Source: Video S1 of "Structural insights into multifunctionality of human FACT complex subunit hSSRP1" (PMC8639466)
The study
The authors characterise the separate domains of human SSRP1, a subunit of the histone chaperone FACT, using crystal structures, binding assays and single-molecule imaging. One part compares two purified versions of its DNA-binding HMG domain, residues 520–616 and the shorter 546–616.

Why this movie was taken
It belongs to the single-molecule test of the HMG domain on long double-stranded DNA. There are no cells. Biotin-labelled lambda phage DNA (48,502 bp) is attached by one end to the surface of a flow cell, stretched by buffer flow (50 µl/min in the results text) and stained with SYTOX dye for fluorescence microscopy; purified protein is then pumped in. The text cites this video for the 520–616 version; the frames carry no labels. Untagged and GFP-tagged proteins were both used, and it is not stated which is filmed here or whether the grey signal is DNA dye or GFP. Single greyscale panel; frame interval, scale and moment of protein arrival are not given.

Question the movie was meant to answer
What, if anything, happens to the flow-stretched DNA molecules when this HMG fragment is introduced?

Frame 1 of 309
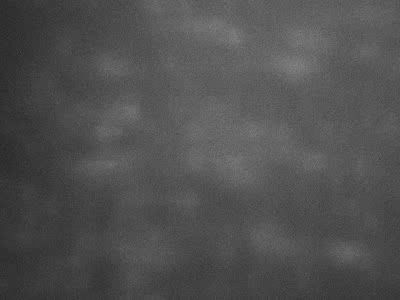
The system here is single molecules of lambda DNA, each held to the flow-cell surface by a biotin-tagged end, and a purified piece of SSRP1, the HMG domain with its preceding basic stretch (residues 520–616). Left alone, a 48.5-kb DNA, about 16 µm of contour, collapses by thermal motion into a loose, fluctuating coil. Buffer flow drags on the free chain and draws it out downstream, so its visible length reports a balance between drag and anything that shortens it. HMG boxes of other proteins insert into the minor groove and bend DNA sharply; many such bends, or protein bridging distant segments, could pull a tethered chain in against the flow. The experiment asks whether this fragment does so.

At this moment no DNA can be followed as an extended strand. The fluorescence forms faint, broad patches, a few drawn out along one shared axis, over a diffuse background. These could be slack, wobbling tethers before flow takes hold, or stretched molecules lying out of focus; one frame cannot separate the two. Free dye or GFP protein in solution might add to the haze. Nothing yet shows whether protein has arrived, so I can't treat this as a stretched, protein-free baseline.

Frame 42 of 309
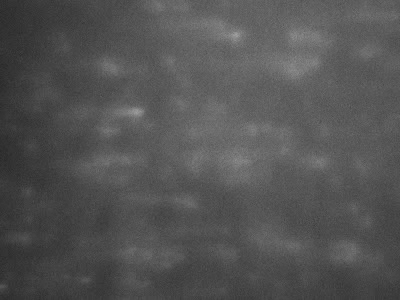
The DNA molecules are already aligned by flow, and I see no response to protein yet. Frames 1 to 41 repeat one and the same picture, so the stillness of the patches says nothing about whether the tethers were slack or stretched. Frame 42 is the first new view: patches across the field sharpen roughly where they were, and small spots emerge from the haze. That is most simply focus coming closer to the tethered layer, so the out-of-focus reading now looks the better one, and the brighter signal does not show binding or compaction.

Several molecules now appear as faint streaks along one axis, the clearest ending in a bright tip, always toward the same side. In a flow-stretched tether, tension is highest at the anchor and falls to nearly zero at the free end, where the chain stays coiled and dye-dense, so the tip is probably the downstream free end. Protein-condensed DNA could look similar; a tip retreating toward its anchor would favour that.

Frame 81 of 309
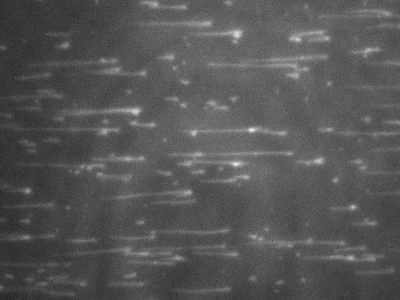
The DNA is being held extended by steady flow, and no molecule has visibly shortened. As focus reaches the tethered layer, the patches resolve into many parallel strands, confirming the out-of-focus reading. The bright tips recognisable at frame 42 stay at about the same downstream positions through frame 81, so drag still balances the chain's entropic recoil.

The downstream ends shift sideways and change shape from frame to frame. Two neighbouring tethers nearly merge at their tips around frame 68, then separate again. Many strands are dim upstream and brighter at this mobile end, which supports a low-tension, loosely coiled free end rather than protein-condensed DNA.

Lengths already vary widely. The short strands and compact spots are probably sheared fragments or DNA stuck to the surface, though earlier compaction can't be excluded. The long strands offer a working baseline: protein-driven compaction should pull their tips toward their anchors. Whether protein has arrived remains unknown.

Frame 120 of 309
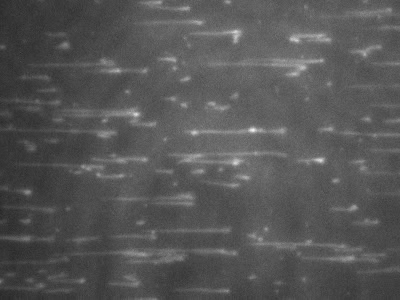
The DNA molecules remain extended, with drag and entropic recoil still in balance, and I see no coordinated shortening. One long tether near the centre of the field draws its tip in slightly by frame 101, reaches out again by 113, and is a little shorter at 120. Others end slightly longer or shorter than at frame 81. Such reversible, unsynchronised changes fit thermal motion of the low-tension free end. Protein-driven compaction should instead pull many tips steadily toward their anchors.

Two neighbouring tethers nearly merge at their downstream ends around frame 94 but are distinguishable again by 120, so this contact gives no evidence of lasting protein bridging. A bright spot partway along another strand stays in place without consistently growing; it is probably an overlapping molecule's end or a surface contact, though a pre-existing cluster is possible.

Either protein has not arrived, or any binding so far shortens the DNA too little to exceed these fluctuations.

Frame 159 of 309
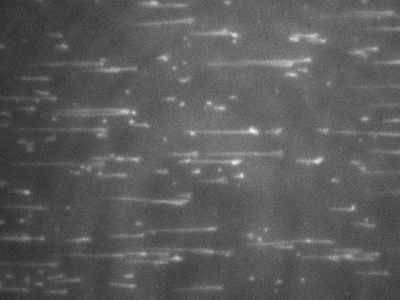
The DNA molecules are beginning to shorten together, the first coordinated response in this movie. Until about frame 139 most free ends still fluctuate around their earlier positions. From roughly 146 to 159, many tips across the field draw back toward their anchors, while stationary surface spots and the upstream portions of the tethers keep their places, so stage drift does not explain it. The retreat is modest and uneven: several long strands lose about a tenth or more of their visible length, while others barely change.

This is the pattern expected if the HMG fragment has arrived and is binding along the DNA. Many local bends, loops or bridges between segments would take up contour and pull against drag. The haze between molecules, level from frame 81 to 141, also starts to brighten over the same interval, by about 4%. That suggests a new solution is entering, carrying fluorescent protein or a different amount of dye. A fall in flow would also shorten every tether but would not by itself brighten the haze, so protein action is probable but not established. The strands remain largely straight, arguing against complete loss of flow. Progressive shortening into compact, persistent spots would strengthen the protein reading; re-extension would weaken it.

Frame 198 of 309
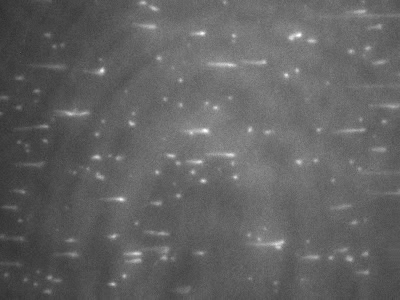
The DNA molecules are now compacting strongly and progressively, with no re-extension, which strengthens the protein reading. Free ends retreat toward fixed anchors, faster after about frame 172, and by 198 several long tethers keep only about a third of their length at frame 159. Many shorter ones have become compact spots. The remaining strands stay straight and aligned with flow, often with brighter downstream ends; simple flow loss should leave looser, writhing coils. The haze between molecules keeps brightening in step, now about 15% above its earlier level, as expected if the inflowing solution has changed. Arrival of the HMG fragment is therefore the likely cause, though no protein-free control is shown here and the haze itself could be protein or dye.

Compaction probably advances from the free end, where tension is lowest. Bound fragments may bend the DNA and, helped by their basic stretch, hold distant segments of one molecule together against drag.

Overlapping neighbours separate as they shorten, so lasting bridges between them are not evident. One correction: the bright tip on the long central tether was probably partly a separate, overlapping molecule, since a spot stays there as the tether withdraws.

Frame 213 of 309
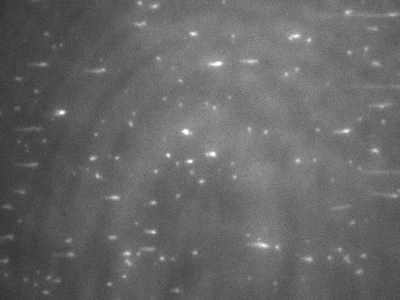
Most of the shortening DNA molecules are now reaching the end of compaction: the flow-stretched chain is packed into a small, dense body beside its anchor. The central tether collapses from a short rod to a bright spot by about frame 208 and stays that way through 213, and several neighbours end similarly.

The bodies look brighter because the DNA is concentrated, but the total light from several tethers, steady while they were extended, has fallen to roughly half. Bound GFP protein adding light is therefore not evident. Steady bleaching is a poor explanation, since the loss begins with the collapse; the protein may be displacing SYTOX, or dye may leave as tension drops. In optical-tweezers work, such dyes stay bound longer on tense DNA (PMC4557362).

Flow is evidently still pulling. The remaining strands are straight and aligned, and some near the downstream edge stay extended, though their ends may lie out of view. Drag that no longer re-extends the collapsed molecules suggests many bends plus protein-held contacts within each DNA, but bending and bridging can't be separated here.

Progress is uneven: a few tethers barely shorten, perhaps from differences in local protein supply, tension or surface sticking. Close neighbours collapse into separate spots, so compaction appears mainly within single molecules.

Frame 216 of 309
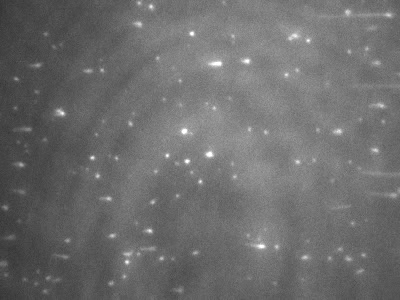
The slower DNA molecules are now catching up, so much of the unevenness I described reflects different timing rather than resistance to compaction. Over these three frames, several short rods on the upstream side lose roughly a third to half of their remaining length: their free ends draw in while their anchored ends stay nearly put, and the shortened DNA forms denser, blunter bodies. Two rods beyond the centre, toward the downstream side, do the same. Molecules already packed into spots stay compact, with no re-extension against the drag.

Laggards lie on both sides of the field, which a simple upstream-to-downstream protein front would not explain. Probably each molecule shortens at its own pace as bends and internal contacts accumulate.

One retreating tether leaves a small spot where its tip had been, most simply a separate, overlapping molecule. A few long downstream strands remain extended, though the uppermost one's tip has retreated slightly.

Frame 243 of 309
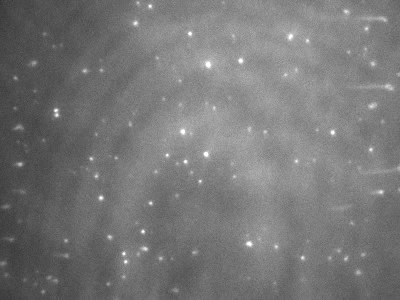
The DNA molecules are completing compaction, and the long downstream tethers are now joining in. The remaining short rods, including the bright one just above the centre and the one lower down past it, draw in from their free ends through frames 225–243 and become round, dense spots near their upstream ends. Many already compact bodies also shift slightly upstream while fainter surface spots keep their places, as expected if internal contacts are still tightening.

Near the downstream edge, one tether's free end first comes into view around frame 225 and keeps retreating as a dense head on a thin, straight stem. That fits condensation starting at the low-tension end while drag keeps the rest stretched, and shows this strand had looked resistant partly because its tip was out of view. A neighbour still runs past the edge, and a few dim strands barely change, perhaps because they are stuck to the surface.

One upstream cluster resolves into two spots, again favouring compaction within molecules over bridging between them.

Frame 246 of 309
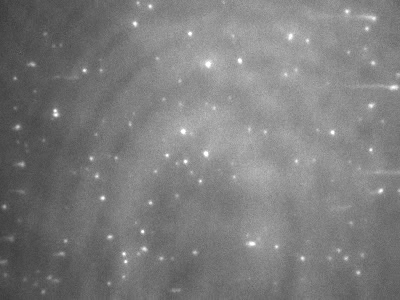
Most DNA molecules have finished compacting, and over these three frames only the last long downstream tethers are still changing. The uppermost one's free end draws back by about a sixth of its visible length while the thin stem stays straight and aligned. Much of that is recoil: the end had briefly reached outward at 243, beyond its place at 237, so the net gain of internal contacts over drag in this step is small. The next one down does not retreat. Its loose, hooked end gathers into a denser, straighter head at nearly the same distance, so it may have paused, or thermal motion of the end may mask a small change. The neighbour below still runs past the edge.

Bodies already compacted stay compact. A few tighten slightly, while one or two stretch a little along the flow, no more than fluctuation, and none re-extends. This persistence fits stable protein-held contacts.

A faint streak appears among the upstream spots where none was visible before; it is probably untethered DNA carried past by the flow, not a tether re-extending, since the neighbouring spots remain intact.

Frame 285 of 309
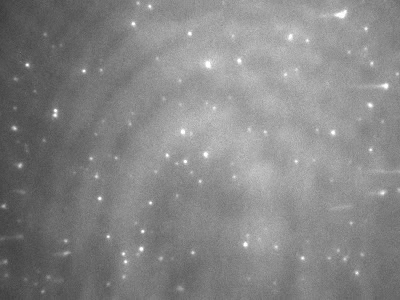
The last visible downstream DNA molecules are still compacting, more slowly than the main wave. The uppermost tether loses roughly half its remaining length, and its free end gathers into a large, dense head on a short, straight stem. Some of the head's brightness and its uneven outline come from a stationary neighbouring spot that it now overlaps, so this is not evidence of bridging. The next tether's head wobbles, then ends slightly nearer its anchor, suggesting slow shortening rather than the pause I proposed. The neighbour below intermittently shows a bright patch at the edge, probably its own condensed free end.

Elsewhere, a few short rods finish becoming round spots, and most compacted bodies persist, as stable internal contacts would predict. Two dim strands remain unchanged, probably stuck to the surface. The earlier faint upstream streak is gone, supporting drifting DNA.

At the upstream edge one short tether does the opposite. Its blunt body draws out from about frame 267 into a fainter streak roughly half as long again, and it is still there at 285. Lasting over many images at one place, this is a tethered molecule partly re-extending, so its contacts have probably loosened under drag.

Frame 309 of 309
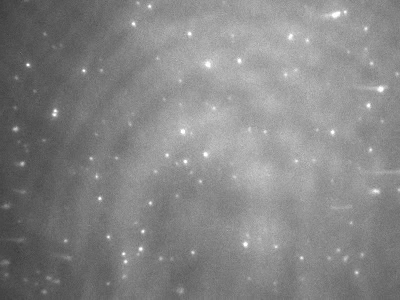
The DNA molecules end the movie compacted, with only a few downstream tethers still tightening. The uppermost tether draws its dense head clear of a neighbouring spot, which stays where it was, confirming that part of the head's earlier brightness was overlap. The lower short tether takes up most of its stem and becomes a blunt body nearer its anchor. Between them, one tether's head first reaches slightly farther out and then ends slightly closer in, so its net shortening barely exceeds fluctuation. Their neighbour still runs past the downstream edge.

Most compact bodies hold, but two upstream molecules do not. The one at the upstream edge stays drawn out as a faint streak through 309, so its partial re-extension lasts, and another alternates between streak and blob. Their internal contacts are probably looser or fewer.

Overall, the DNA collapses within individual molecules and mostly stays collapsed. The haze, which began to brighten as the tethers began to shorten, is now about half again its starting-baseline level, supporting a change of solution at that time. HMG 520–616 is the probable cause, through bending and bridging, but this movie can't separate those two mechanisms, test reversibility on protein removal, or show which residues are required.

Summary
Each tethered lambda DNA balances flow drag, which extends it, against thermal recoil and any protein contacts that shorten it. Frames 1–41 repeat one blurred image; parallel strands are resolved by frame 81. Through about frame 139, their free ends fluctuate reversibly around steady positions, giving a working baseline. Many free ends then retreat together from about frames 146–159, and faster after frame 172. The haze between molecules, level until about 141, starts to brighten at the same time and ends about half again as bright, as if a new solution entered. By frame 213 most molecules are short rods or dense spots near their anchors; slower ones follow through frame 243, and a few downstream tethers are still tightening at frame 309. Most collapsed molecules do not re-extend while the remaining strands stay aligned, so the collapse persists against drag. As they collapse, several molecules lose about half or more of their total light, probably because dye leaves the DNA. Binding of the HMG fragment is the probable cause. HMG boxes of other proteins bend DNA sharply, and one, Nhp6A, shortened tethered lambda DNA to about half and stayed bound through a buffer wash (PMC5331113); here, many bends plus protein-held contacts between segments of one molecule could store the contour, though this movie cannot separate them.

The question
Most of the stretched DNA molecules shorten progressively toward their anchors and become compact, persistent bodies. Frames 81–120 show the extended state, 146–198 the onset and main retreat, 213–243 the collapse of most remaining tethers, and 309 its persistence. A few strands scarcely shorten, one at the upstream edge partly re-extends from about frame 267, and another alternates between streak and blob.

The movie answers clearly what happens to the DNA, but only partly why. The collective onset, with strands aligned and the haze brightening, favours inflow of HMG 520–616 over flow loss, but protein arrival is unmarked, the haze could be protein or dye, and no protein-free control is shown. In the study's second movie, whose protein is not stated here, most strands keep their length, several shorten in single abrupt jumps, and the haze shows no sustained rise. The smooth, shared retreat here is therefore unlike sudden breakage or release of individual strands. Bending versus bridging, reversibility and the role of residues 520–545 remain untested here.

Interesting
First, some late downstream tethers carry a dense head on a thin, straight stem (frames 225–309). Condensation probably nucleates at the low-tension free end and reels in the stem. I am moderately confident, since overlapping spots brighten one head. Varying flow, or holding both DNA ends at set forces, would test whether tension blocks it.

Second, close neighbours collapse into separate spots, and one upstream pair stays distinct from frames 243 to 309. Contacts probably form mostly within molecules, though anchors may simply keep neighbours apart. I am fairly confident of the pattern. Two-colour DNAs at higher tether density, or mixed free in solution, would test bridging.

Third, molecules collapse at different times, and a few do not collapse. Laggards on both sides argue against a simple protein front; chance nucleation, DNA damage or surface sticking could explain them. My confidence in any one cause is low. Labelled protein, a flow-arrival marker, flow reversal to expose stuck DNA, and a protein-free wash would help.

